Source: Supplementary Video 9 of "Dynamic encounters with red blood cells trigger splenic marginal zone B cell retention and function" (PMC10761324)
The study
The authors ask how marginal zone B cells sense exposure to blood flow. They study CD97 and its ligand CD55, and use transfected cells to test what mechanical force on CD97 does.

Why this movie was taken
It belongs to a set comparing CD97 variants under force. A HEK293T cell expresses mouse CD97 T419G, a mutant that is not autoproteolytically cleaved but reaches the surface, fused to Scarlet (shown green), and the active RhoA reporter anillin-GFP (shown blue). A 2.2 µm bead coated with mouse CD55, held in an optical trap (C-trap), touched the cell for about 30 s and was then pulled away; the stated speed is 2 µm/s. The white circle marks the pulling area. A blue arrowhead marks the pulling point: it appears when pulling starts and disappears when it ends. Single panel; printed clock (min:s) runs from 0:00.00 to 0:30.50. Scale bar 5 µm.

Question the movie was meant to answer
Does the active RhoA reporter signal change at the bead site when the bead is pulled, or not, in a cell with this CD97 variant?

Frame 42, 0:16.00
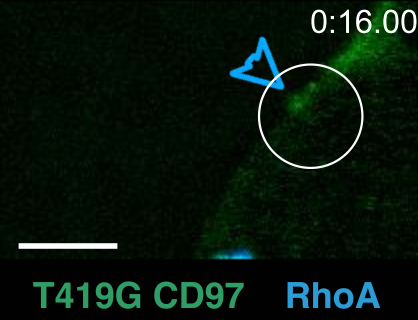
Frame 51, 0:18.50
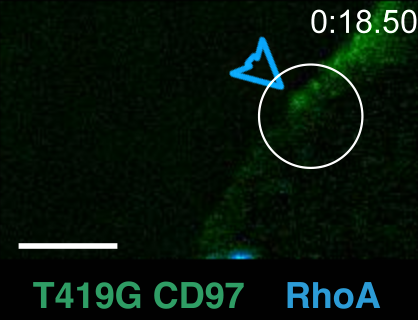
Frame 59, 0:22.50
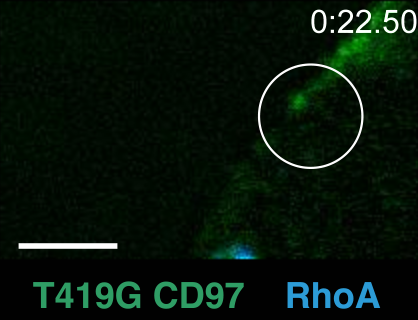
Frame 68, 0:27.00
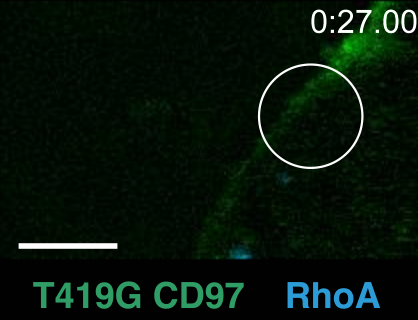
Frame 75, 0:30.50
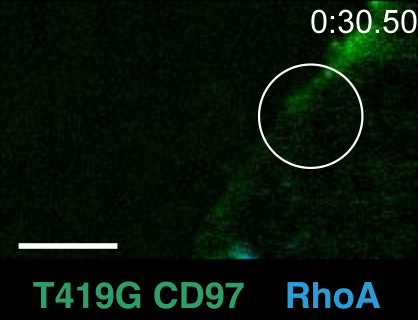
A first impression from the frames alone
The returning bead shows as a hollow shell, then a dot, so it may carry a surface coat of cell material. Seen: at 0:25.50 the object is a faint hollow ring about 2 µm across, close to the 2.2 µm bead. By 0:27.50 only a small compact dot remains near its path. Earlier traces (0:00-0:01.50 and 0:15.00) are fainter and show no ring. Inference: a ring that shrinks to a dot is what optical sections through the equator and then the cap of a fluorescent shell would look like. Autofluorescence from the bead interior should look filled. With T419G the receptor cannot shed its extracellular fragment at the GAIN site, so the CD55 bond could release by pulling a piece of CD97-bearing membrane and cortex off the cell. That would fit the roughly halved CD97 patch and signal in both channels. Edge scattering or reflection could also give a ring, and focus alone could explain why it is brighter late.

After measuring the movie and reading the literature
Bead looks hollow with normal receptor too
The returning bead really does show briefly as a faint hollow ring, but one normal-receptor movie shows a similar broken ring and three movies show faint bead-like light before the first marked pull, so bead optics or a coating unrelated to the mutation is likelier than membrane torn off the mutant cell, though no bare bead was filmed to prove it.

The test that would decide this, a bare bead imaged through focus or a bead pulled from cells without CD97, is not in the paper's movies. The cause of the ring therefore stays inferred.

What is seen: at 0:25.50 one bead-sized hollow ring, about 1.8 µm from crest to crest, lies in the medium in both channels. Its ring score is 13.1; the highest in 25 empty frame files is 3.1. It is ringed in 3 of 6 successive frames, then a filled disk, a patch and a spot, so the shape does not shrink smoothly.

The first reader proposed that uncleavable CD97 lets the bead tear off a coat of cell membrane. Counting across six movies weakens that. An incomplete ring of similar brightness appears in 1 of 2 wild-type movies (Video 8, frame 63: ring +9.7, core +1.6; here +11.9 and +1.7), and in 0 of 1 other T419G movie. Bead-like light is visible before the first marked pull in 3 of 4 wild-type and T419G movies. Beads were preassociated with cells, so these early signals are not from proven naive beads. In Video 10 only, the two channels light different sides of the bead, about 1.2 µm apart, moving or nearly still, with another offset at the start. That argues for optics in that one movie.

Several measurements go the other way. Both rings occur late, after pulling began. Bead signal is higher late in two movies, though not in Video 7. The CD97 patch fades to about 0.3 of its starting value after background subtraction, against 0.45 for an unpulled strip, so some patch-specific loss is possible, although it is gradual with no step at release. Bead colour is too variable to name its source. These keep a coating alive.

My ranking: light from the bead itself, shaped by focus, about 65%; a coating gathered with any CD97 variant, about 25%; mutant-specific membrane tearing, about 8%; noise, about 2%. The claim covers these few beads only; the two PBM movies could not be tested.

The paper does not mention bead light in the text read; Fig. 6f uses earlier frames and Fig. 6c,d measure the cell side. The nearest opened precedent, ring light on polystyrene spheres, needs a special film. Searches found no report of uncleaved CD97 stripped onto a bead. Nothing new is established.

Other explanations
B. A protein or membrane coating on the bead, adsorbed or gathered during contacts with any CD97 variant, about 25%. For: shell shape, both rings late, preassociated beads. Against: separated channel spots in Video 10. Early signal does not exclude it.
A. Membrane/cortex torn off because T419G cannot release its NTF (first reader), about 8%. For: late brightening, two channels, extra patch loss. Against: the WT ring (1 of 2 WT movies); no ring in the other T419G movie (0 of 1); signal before the first marked pull. A contact at one spot should leave a cap, not a nearly full ring (inference). Patch: raw green falls 48 to 23 at the patch and 77 to 41 on an unpulled strip; after subtracting about 11.5 background the patch falls to about 0.3 and the strip to about 0.45, so a patch-specific loss remains possible; it is gradual, with no step at release.
Colour does not decide: bead blue/green is 0.17-0.56 over frames 63-69, against 0.135-0.185 in cell pixels of similar brightness; in Video 8 the bead is 0.31 and the cell edge 1.1, largely blue blobs.
C. Noise, compression or overlay, about 2%: opposed by the null search and the movement.

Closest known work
Nearest opened paper: PMC8964696 (passages): 3 µm polystyrene spheres show a bright rim by Raman, with a similar ring under a fluorescence microscope. Same: ring light on polystyrene. Differs: needs a thin silicon nitride film, not seen on glass; a precedent, not a mechanism for this bead. What is left as new: nothing established; only an unmentioned ring on trapped CD55 beads in 2 of 6 movies.
PMC10761324 (source, opened): same movie; bead light not mentioned in the passages read. PMC11027178 (opened, passages): force-confocal toolbox; nothing on rings or autofluorescence in the passages returned. PMC12384904 (opened, passages): mechanical ADGRE5 signalling depends on GPS and CD55; no membrane transfer to beads in the passages. PMC8231098 (opened, passages): trogocytosis review; no bead pulling in the passages. PMC3022012 (abstract only): macrophages take rituximab with membrane from B cells; transfer is by a live cell. PMC8191316 (abstract only): CD97-CD55 structure suggesting mechanosensitive activation. Searches found no paper on uncleaved CD97 stripped with membrane onto a bead.

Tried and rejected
Colour matching of bead to cell: rejected, bead blue/green swings threefold and dim cell pixels are biased. Early versus late brightness: rises in Videos 8 and 9, not in Video 7; not usable without matched focus. Automatic disk centring failed at some positions (a check frame 67; a check frames 6 and 9; a check Video 10 frames 6 and 8, Video 8 frame 64); those values were not used. Patch halving as evidence of loss: partly shared by an unpulled strip, with an extra loss left over. In Video 10, fixed channel shift rejected because the offset differs at frames 6-9, and scan delay because it stays when the bead is parked. Not run: naive beads, CD97-negative cells, raw stacks (unavailable); no tool calls were left for further tests.

